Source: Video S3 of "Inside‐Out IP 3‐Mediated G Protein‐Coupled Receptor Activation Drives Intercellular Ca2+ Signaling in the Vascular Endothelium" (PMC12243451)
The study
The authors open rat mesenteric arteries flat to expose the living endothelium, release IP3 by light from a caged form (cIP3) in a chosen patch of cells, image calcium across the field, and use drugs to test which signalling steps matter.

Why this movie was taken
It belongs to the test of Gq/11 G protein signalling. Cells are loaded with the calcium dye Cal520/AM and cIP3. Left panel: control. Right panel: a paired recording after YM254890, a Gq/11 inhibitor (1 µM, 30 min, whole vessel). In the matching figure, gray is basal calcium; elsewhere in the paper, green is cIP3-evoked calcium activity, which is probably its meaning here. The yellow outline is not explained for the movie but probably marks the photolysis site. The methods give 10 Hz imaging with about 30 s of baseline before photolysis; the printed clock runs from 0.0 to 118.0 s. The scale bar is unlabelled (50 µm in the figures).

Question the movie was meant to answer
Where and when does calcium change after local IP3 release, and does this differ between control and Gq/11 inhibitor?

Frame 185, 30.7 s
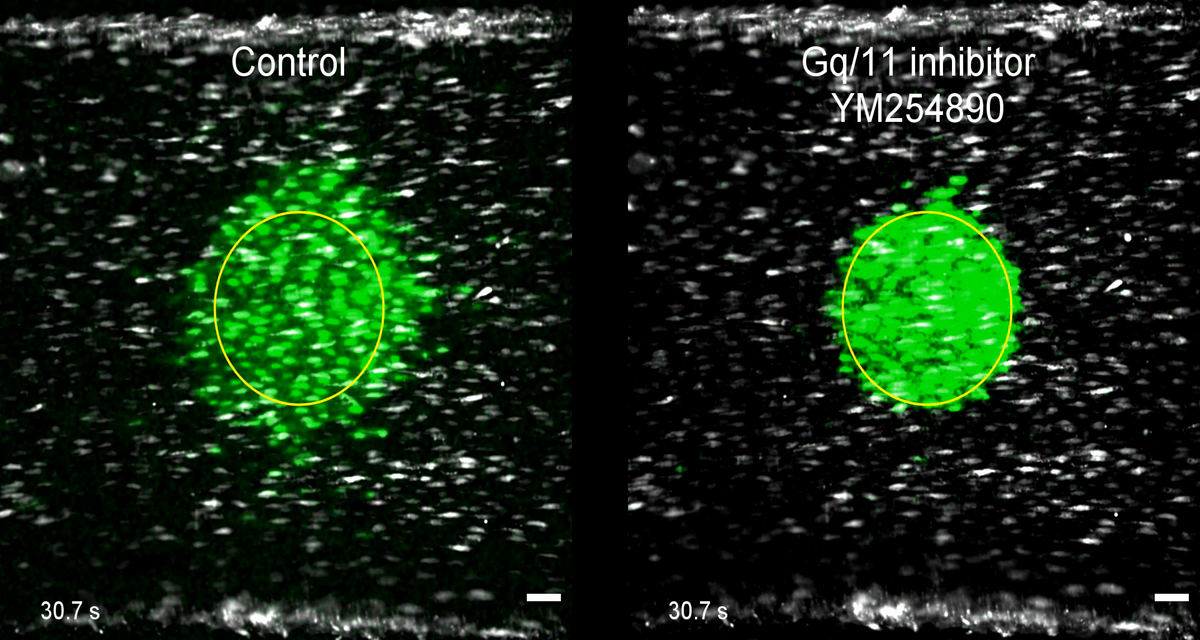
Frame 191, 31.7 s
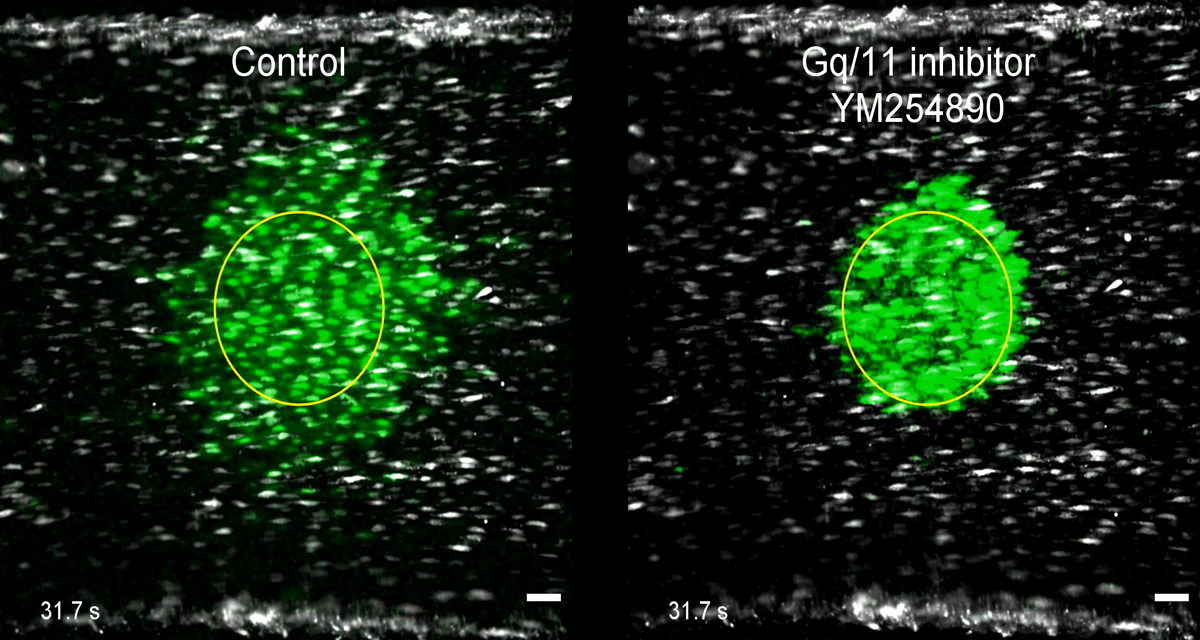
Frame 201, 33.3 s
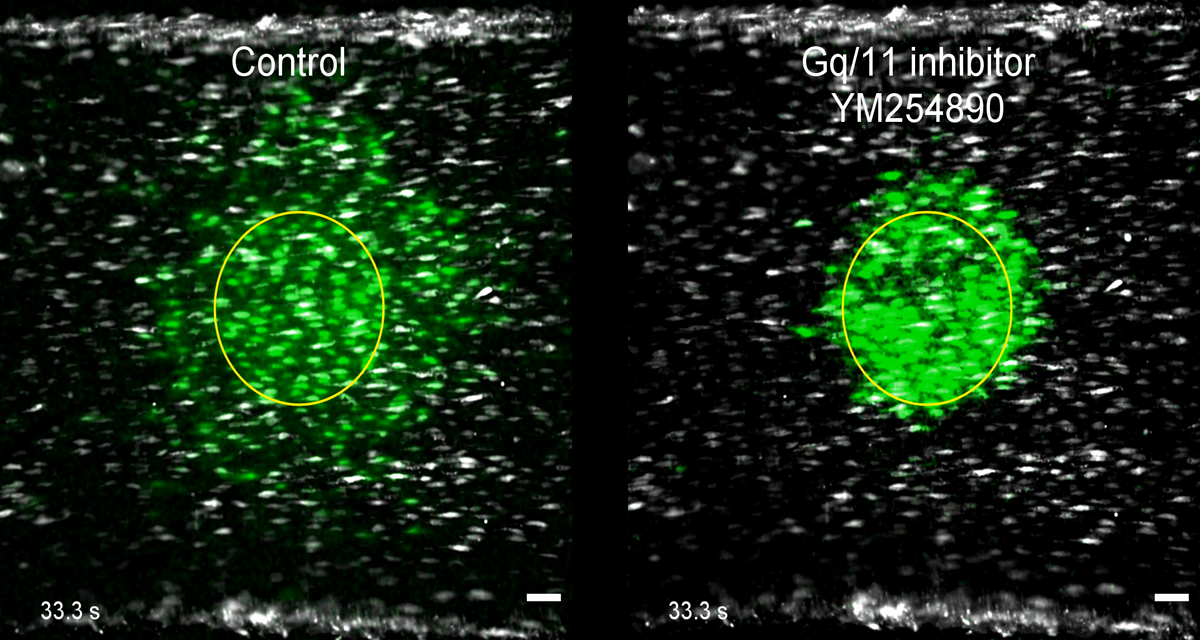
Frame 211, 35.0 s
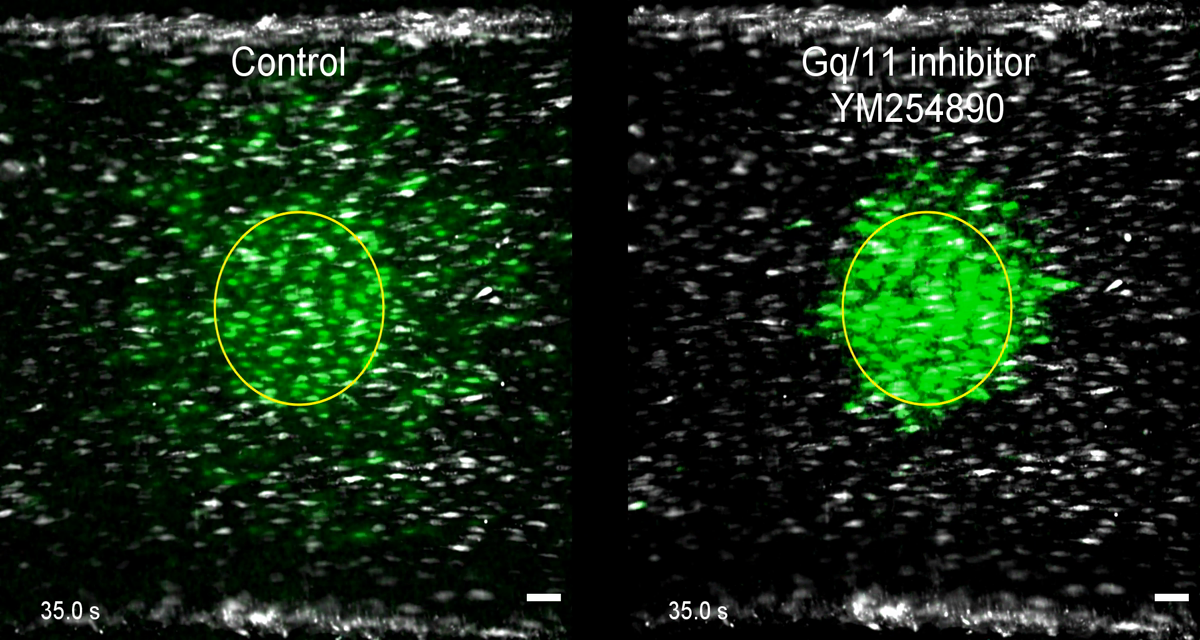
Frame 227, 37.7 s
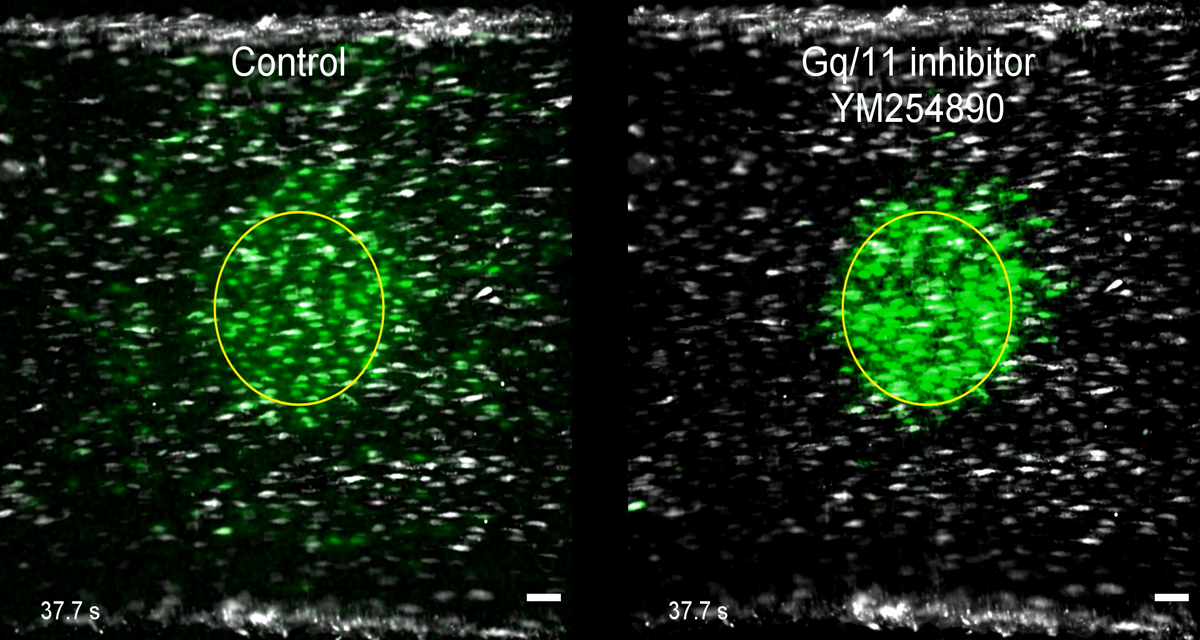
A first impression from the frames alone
Second outward calcium wave through already-fired cells while target calcium falls. The frames show a second, weaker activation moving outward: near 38 s at about 30 µm, 41 s at about 60 µm and 43 s at about 100 µm. Nearly all of these cells had fired in the first wave. The first wave slowed from about 45 to 15 µm/s, but the second runs at roughly 15 µm/s throughout, so the delay between firings seems to lengthen from about 7 s near the patch to 9-10 s further out. IP3-driven oscillations generally run slower at weaker stimulation, so this may be a phase wave of independent repeat firing with nothing newly transmitted. Renewed messenger release is the alternative. The target is dimming at the time, which argues against a second burst of release from it.

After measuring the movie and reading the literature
Neighbour cells re-fire in an outward calcium ripple
After light releases a calcium trigger in a patch of artery lining, most nearby cells fire a second time in a slower outward order, which may be each cell ringing on its own rather than a second message, although no experiment here tests the cause.

No movie here tests the cause: there is no block applied between the two firings and no IP3 measurement. What follows separates what is seen from what is inferred.

Seen. After IP3 is released in a patch of artery endothelium, neighbours fire in an outward wave, and then fire again. In the control panel 166 of 233 cells within 130 um re-fire within 16 s, or 126 of 233 at a stricter threshold; almost none were firing for the first time. Ring averages show the second crest at 37.3 s at 25 um and 43.3 s at 115 um. It is slower than the first: about 13 against 40 um/s by cell regression, 15 against 27 by ring crests. The gap lengthens outward from 6.7 to 12.3 s, and the next gap from 9.0 to 14.8 s. The crest occurs in all eight directions, but its timing is irregular in the outer bins of several.

Inferred. The best reading is that each cell rings on its own, started by the first wave and more slowly further out. A cell's own first time predicts its second better than distance does, with or without its neighbours' second times, and smaller first responses have longer gaps. In the Gq/11-blocked panel 50 of 59 near cells that fired re-fire, and published traces under the blocker oscillate. Target calcium is falling at the time.

Against. Alignment to each cell's own first peak beats a shuffle in only two of four control rings and none of four blocked ones; the amplitude relation reverses under the blocker; neighbours' second times add slightly at every threshold; near cells under the blocker may hold directly released IP3. A relayed wave or a lingering agent remains possible. I give ringing about 60%.

Other movies. Re-firing appears in 2 of 2. S1 control shows lengthening gaps in single cells, but only 9 of 50 nearest cells re-fire and its ring averages are almost simultaneous beyond 115 um. S2, in calcium-free bath, repeats faster with weak order. The ordered ripple is therefore not general.

Paper and literature. Figures 1C, 2A, 3A and 4A plot repeat spikes; Methods time only first peaks, and I found no discussion of later ones. The picture of Figure S2 was not viewed. Nearest is oscillation behind the wave in wounded corneal endothelium; phase waves are a known idea, usually with coupling. What is new is the measured outward order and lengthening intervals.

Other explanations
1. A second transmitted wave (renewed messenger or Gq relay): about 20%. For: outward order; neighbours' second times add a little information at each threshold; distance keeps an effect given t1. Against: target calcium is falling until 42-45 s; own first time predicts better; re-firing in 50 of 59 near cells under YM. The last point is weak: those cells may contain directly uncaged IP3, and YM rings fail the alignment test.
2. A lingering, spreading agent (IP3 or other) that sets when each cell recovers: about 15%. For: late rise of target calcium to 122; graded lag. It also could supply the period gradient of the main explanation, so the two are not cleanly separable here.
3. Display, codec, drift or out-of-focus halo as the whole cause: under 3%. Against: baseline false peaks 0.004 per cell, re-firing in 2 of 2 other movies, spikes in the paper's own traces.
4. Weak coupling (electrical or gap-junction) adjusting phases: not tested.

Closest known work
Nearest opened: PMC6409003 (passages). Wounded bovine corneal endothelium: many cells oscillate during the fast calcium wave, linked to IP3 and ATP; number of peaks is mapped by cell row. Same: repeat firing behind a first wave, varying with distance. Differs: injury, culture, ATP. Left as new: the second firing's own outward timing, its slower speed and the outward-lengthening intervals, in intact artery after an IP3 pulse.
PMC12243451 (source, opened in part): same recordings; repeat spikes in traces, order not analysed.
PMC5226819 (opened, passages): phase versus trigger calcium waves in a model; says a coupling agent is required for phase waves, which counts against a fully uncoupled reading.
PMC6180170 (opened, passages): liver-lobule simulations in which gradients alone gave no waves without exchange; also a caution.
PMC9328419 (opened, passages): same group, caged-IP3 endothelial waves; no second wave in those passages.
PMC13738708 (opened, short text only): injury wavefront; no match for oscillation.
PMC5317010 (not opened, abstract only): oscillatory intercellular waves in fly discs.

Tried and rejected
Own-peak alignment test: passed in 2 of 4 control and 0 of 4 YM rings, so not used as proof. YM beyond 40 um: few cells, noisy averages. Ring averages in S2: no coherent second crest; in S1, flat timing beyond 115 um. Timing beyond 130 um in S3: detection below half and truncated lags, not interpreted. Fixed-period model: rejected, local slope about 2. BAPTA panel of S1: too little first response near the patch. Not done: distance-corrected correlation of successive intervals; simulation of the t1-before-t2 detection bias.

